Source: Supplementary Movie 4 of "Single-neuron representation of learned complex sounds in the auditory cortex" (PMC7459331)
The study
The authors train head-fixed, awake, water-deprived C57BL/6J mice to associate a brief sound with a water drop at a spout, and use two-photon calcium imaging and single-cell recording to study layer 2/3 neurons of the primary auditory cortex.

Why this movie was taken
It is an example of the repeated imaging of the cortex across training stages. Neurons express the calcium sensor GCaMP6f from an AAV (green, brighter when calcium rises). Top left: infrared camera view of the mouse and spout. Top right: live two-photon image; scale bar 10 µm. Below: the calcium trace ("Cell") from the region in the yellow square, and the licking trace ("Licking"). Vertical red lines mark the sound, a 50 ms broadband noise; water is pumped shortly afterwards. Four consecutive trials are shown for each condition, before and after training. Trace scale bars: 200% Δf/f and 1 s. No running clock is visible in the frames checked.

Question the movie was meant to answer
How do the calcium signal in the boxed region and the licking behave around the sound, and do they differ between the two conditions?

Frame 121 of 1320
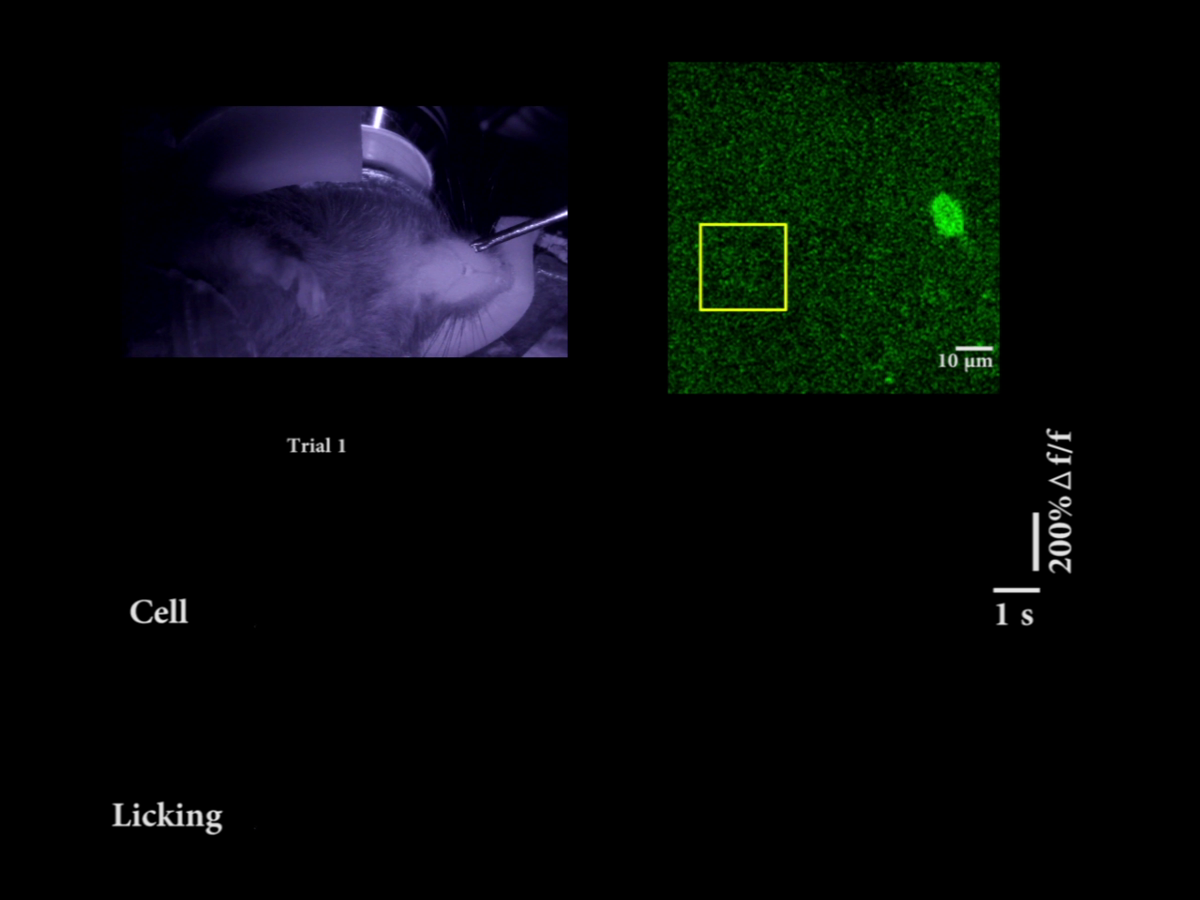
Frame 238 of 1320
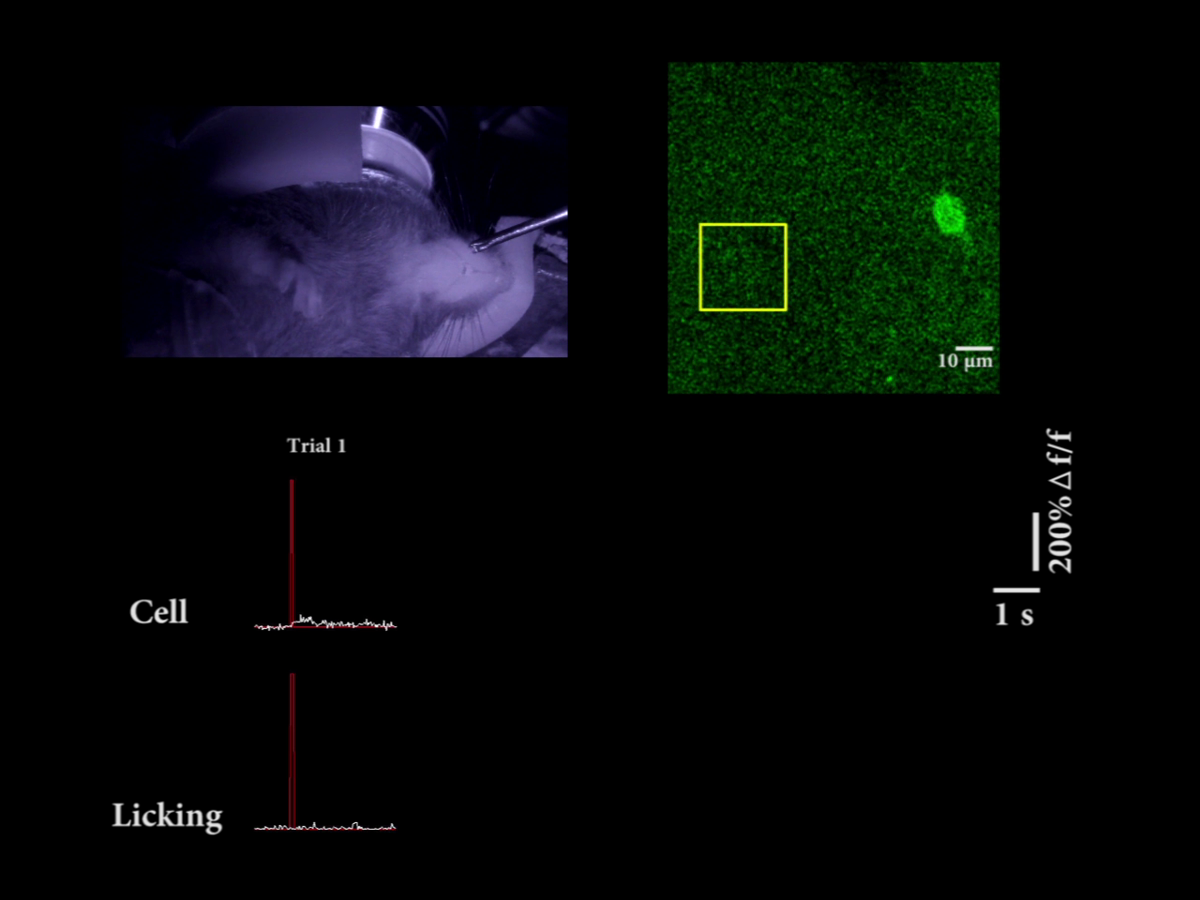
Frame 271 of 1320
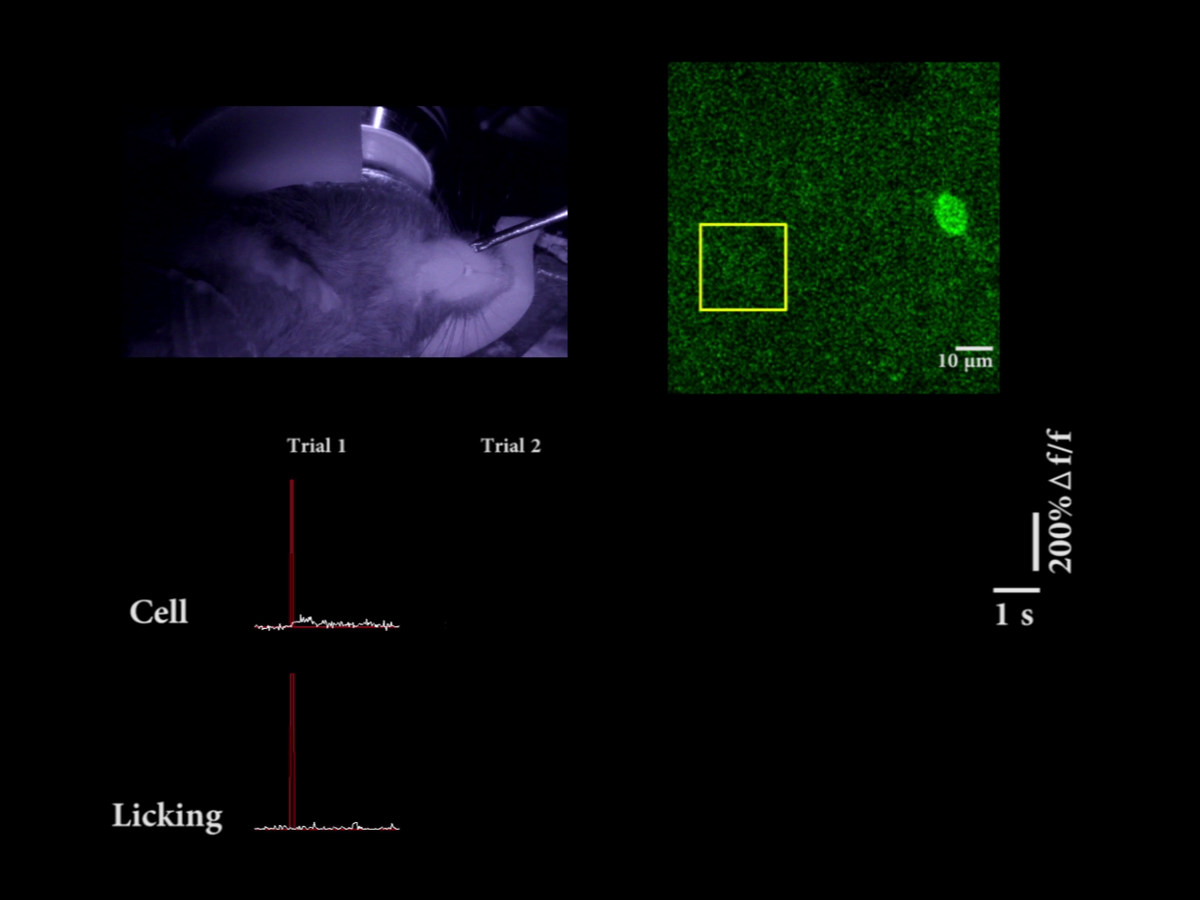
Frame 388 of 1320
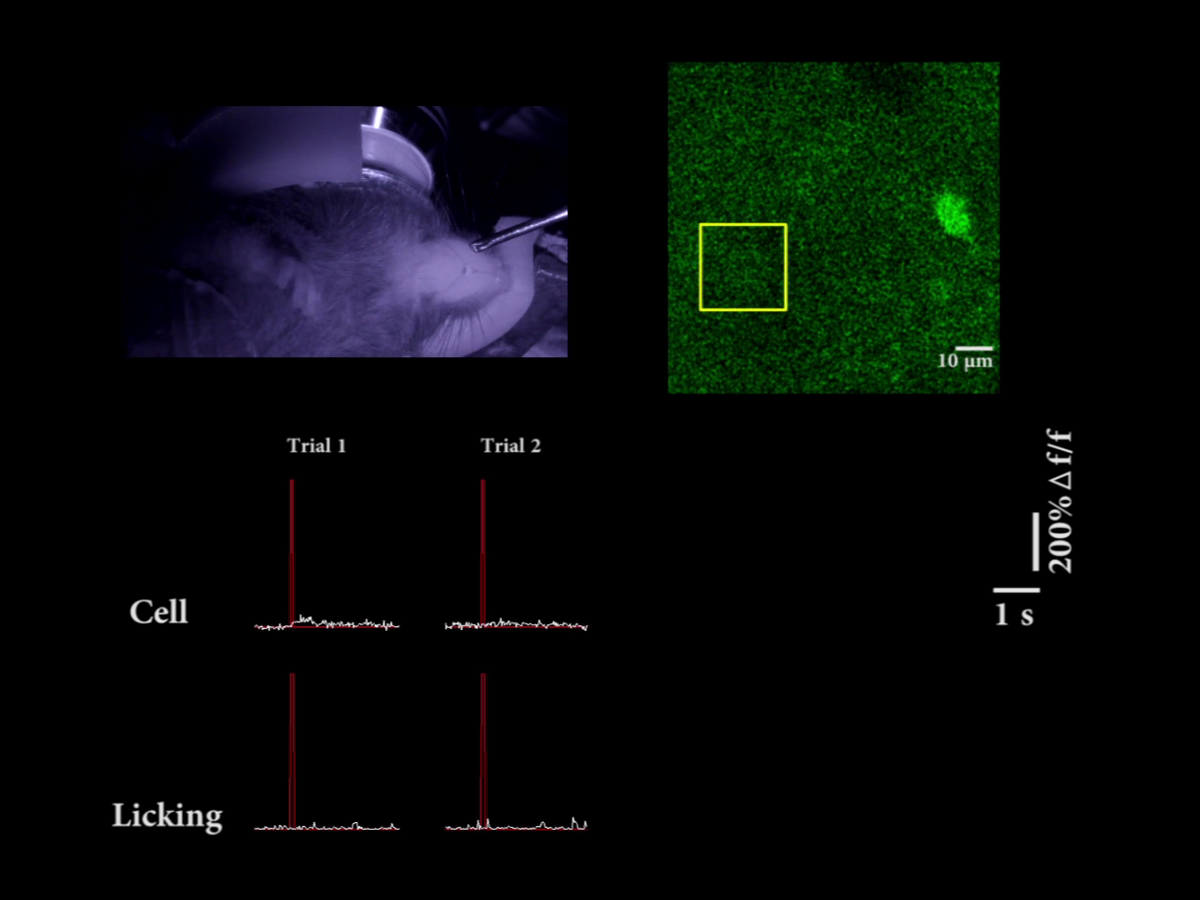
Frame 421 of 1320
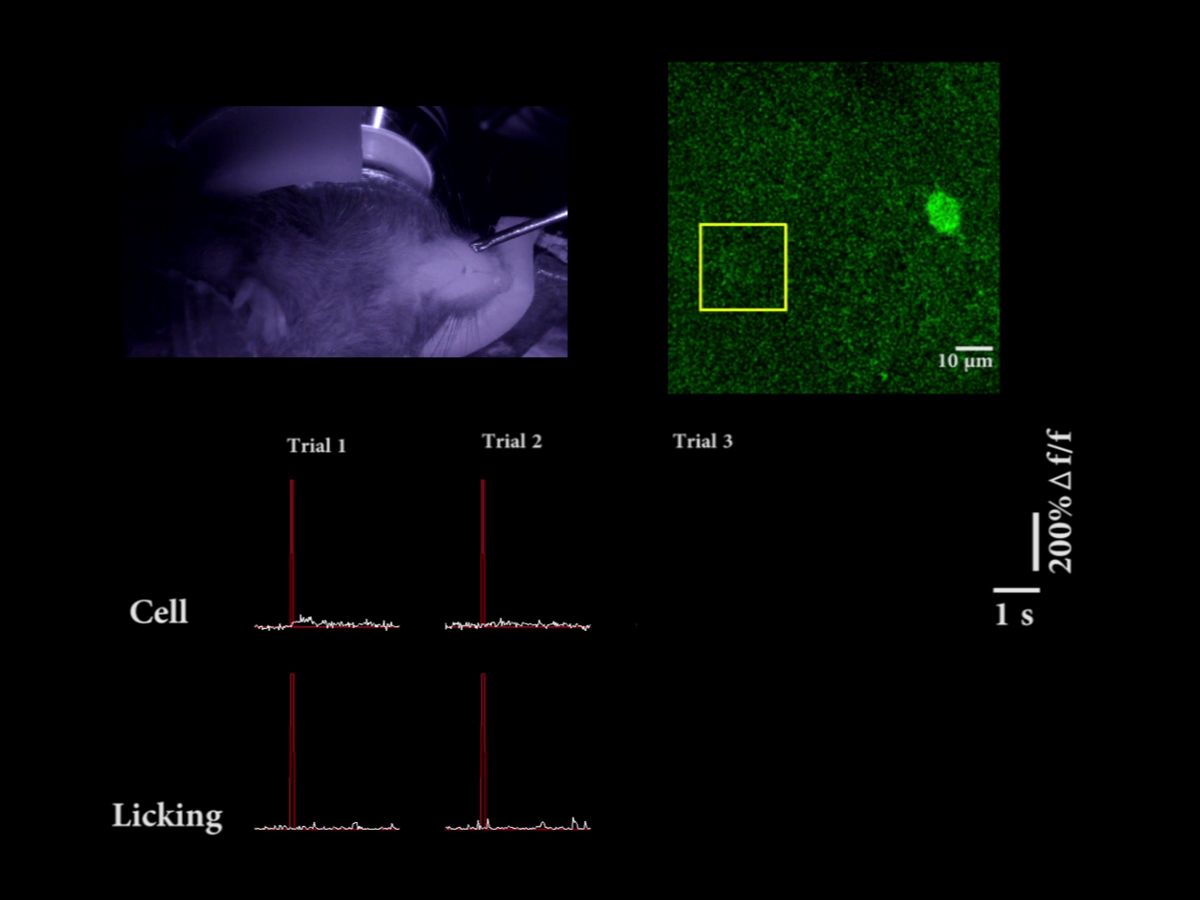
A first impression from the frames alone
A nearly silent neuron becomes a strong, fully reliable responder to a 50 ms noise. Seen: the naive Cell traces stay within about 20-50% Δf/f, with no clear response in trial 2. At the trained stage the same boxed soma jumps to about 210-400% on all four trials. The ring-shaped soma and its basal process visibly fill, while the surrounding neuropil changes by only 10-20%. Known: layer 2/3 auditory neurons usually respond sparsely and weakly, and large GCaMP6f transients usually reflect several spikes. Inference: the cell probably went from occasional single spikes to a sound-triggered burst, which is more than a modest gain change. Its matched distance from the bright neighbour and similar resting contrast make a swapped cell or simple refocusing unlikely. Arousal and engagement remain as alternatives, as does an expression-dependent change in sensor gain.

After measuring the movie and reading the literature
Training turns a near-silent neuron sound-responsive
After a mouse learns that a short noise predicts water, one auditory-cortex cell that barely reacted before lights up strongly on all four trials shown, which is what the paper itself reports for 30 of its 423 cells.

What could not be tested comes first: spikes in this cell, the days between the two stages, and mice that heard the sound without ever being paired with water. I found no such group in the parts of the paper I read.

The observation is real, for one cell in one mouse. Before training the boxed cell's plotted trace peaks at 22-39%; after training it peaks at 181, 297, 189 and 158%, so a strong response appears on 4 of 4 trained and 0 of 4 naive trials. The first reader's 210-400% is about a third too high. Pixels measured over the soma agree: 12-49% naive against 231-255% trained, or 6-63% against 205-239% with the disk re-centred. Display clipping lowers the trained peaks.

Some measurements count against a clean reading. The trained image is brighter throughout, moves 13-20 pixels after the sound against 2-8 before training, and its distant neuropil rises 19-37% against 7-22%. None of these gives a several-fold transient confined to one soma and its processes that decays over one to two seconds, but arousal and movement were not matched.

It is very probably the same cell: the same ring-shaped soma, dark void, vessel, neighbour and bright dot appear in both stages, with a relative shift of about nine pixels. Calcium rises at the sound, while the large lick bout follows 0.8-1.1 s later on three of four trials; on the fourth, licking begins with the sound. Movie 5 repeats the trained response on 5 of 5 trials and Movie 6 on 3 of 3 for the preferred chord. Neither shows a cell before training.

The change from about one spike to a burst is inferred from the paper's calibration, not recorded here.

Nothing is left as new. The paper reports it for 30 of 423 cells, with a fall after detraining, and plots it in Fig. 2d-f and Supplementary Fig. 3. Nine targeted cells, imaged with another dye, fired bursts of about 100 Hz starting before licking. In seven mice bursting persisted as licking fell. The nearest other paper I opened, PMC10703882, tracked cells daily and found a step from quiescence to bursting. Detraining with sound alone argues against simple exposure but does not settle it. The finding scores low because it is what the movie was made to show.

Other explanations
(1) Swapped cell or refocus, about 3%: against, matched ring soma, void, vessel and dot; for, a 9 px relative shift and some focal difference. (2) Expression, laser or detector gain as main cause, about 5%: for, everything is brighter; against, dF/F is normalised, the paper's population shifts only about 10%, and responses fall after detraining. (3) Arousal, engagement or movement as main cause, about 6%: for, more image motion, small early mouth movements and wider neuropil rise in trained trials; against, calcium precedes the large lick bout in 3 of 4 trials, and in 7 Cal-520 mice bursting stays at about 90% as licking falls. Bursts are lost in 9 of 9 cells under isoflurane in the 2023 paper, so wakefulness matters. Arousal was not measured in this movie. (4) Motion artefact, about 1%: transients decay over 1-2 s with filled dendrites. (5) Repeated exposure without pairing: not excluded; detraining with sound alone reversed responses, which argues against it but is not the same test.

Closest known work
PMC7459331 (source, opened): the same finding and movie, with population data, spikes, detraining and satiety; nothing is left as new. PMC10703882 (opened by passages): same group, 2023, GCaMP6m, chords; 13 mice and 1862 neurons imaged daily, with a step-wise change from quiescence to bursting; differs in sensor and sound. PMC10020347 (opened by keyword, no match): by its abstract a method paper. PMC5767681 (abstract only): fear learning with chronic imaging of auditory cortex.

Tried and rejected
Cell swap or refocus (registration and averaging); clipping as the cause (it compresses trained peaks); pure gain (dF/F is normalised); motion (larger in trained trials, but wrong time course); licking as the driver (onset times; trial 3 alone cannot separate them). The box mean dilutes the response (about 100% trained, 5-23% naive), so a soma disk was used, fixed and re-centred. An automatic split of Movie 6 by sound failed, so its trials were counted by eye.

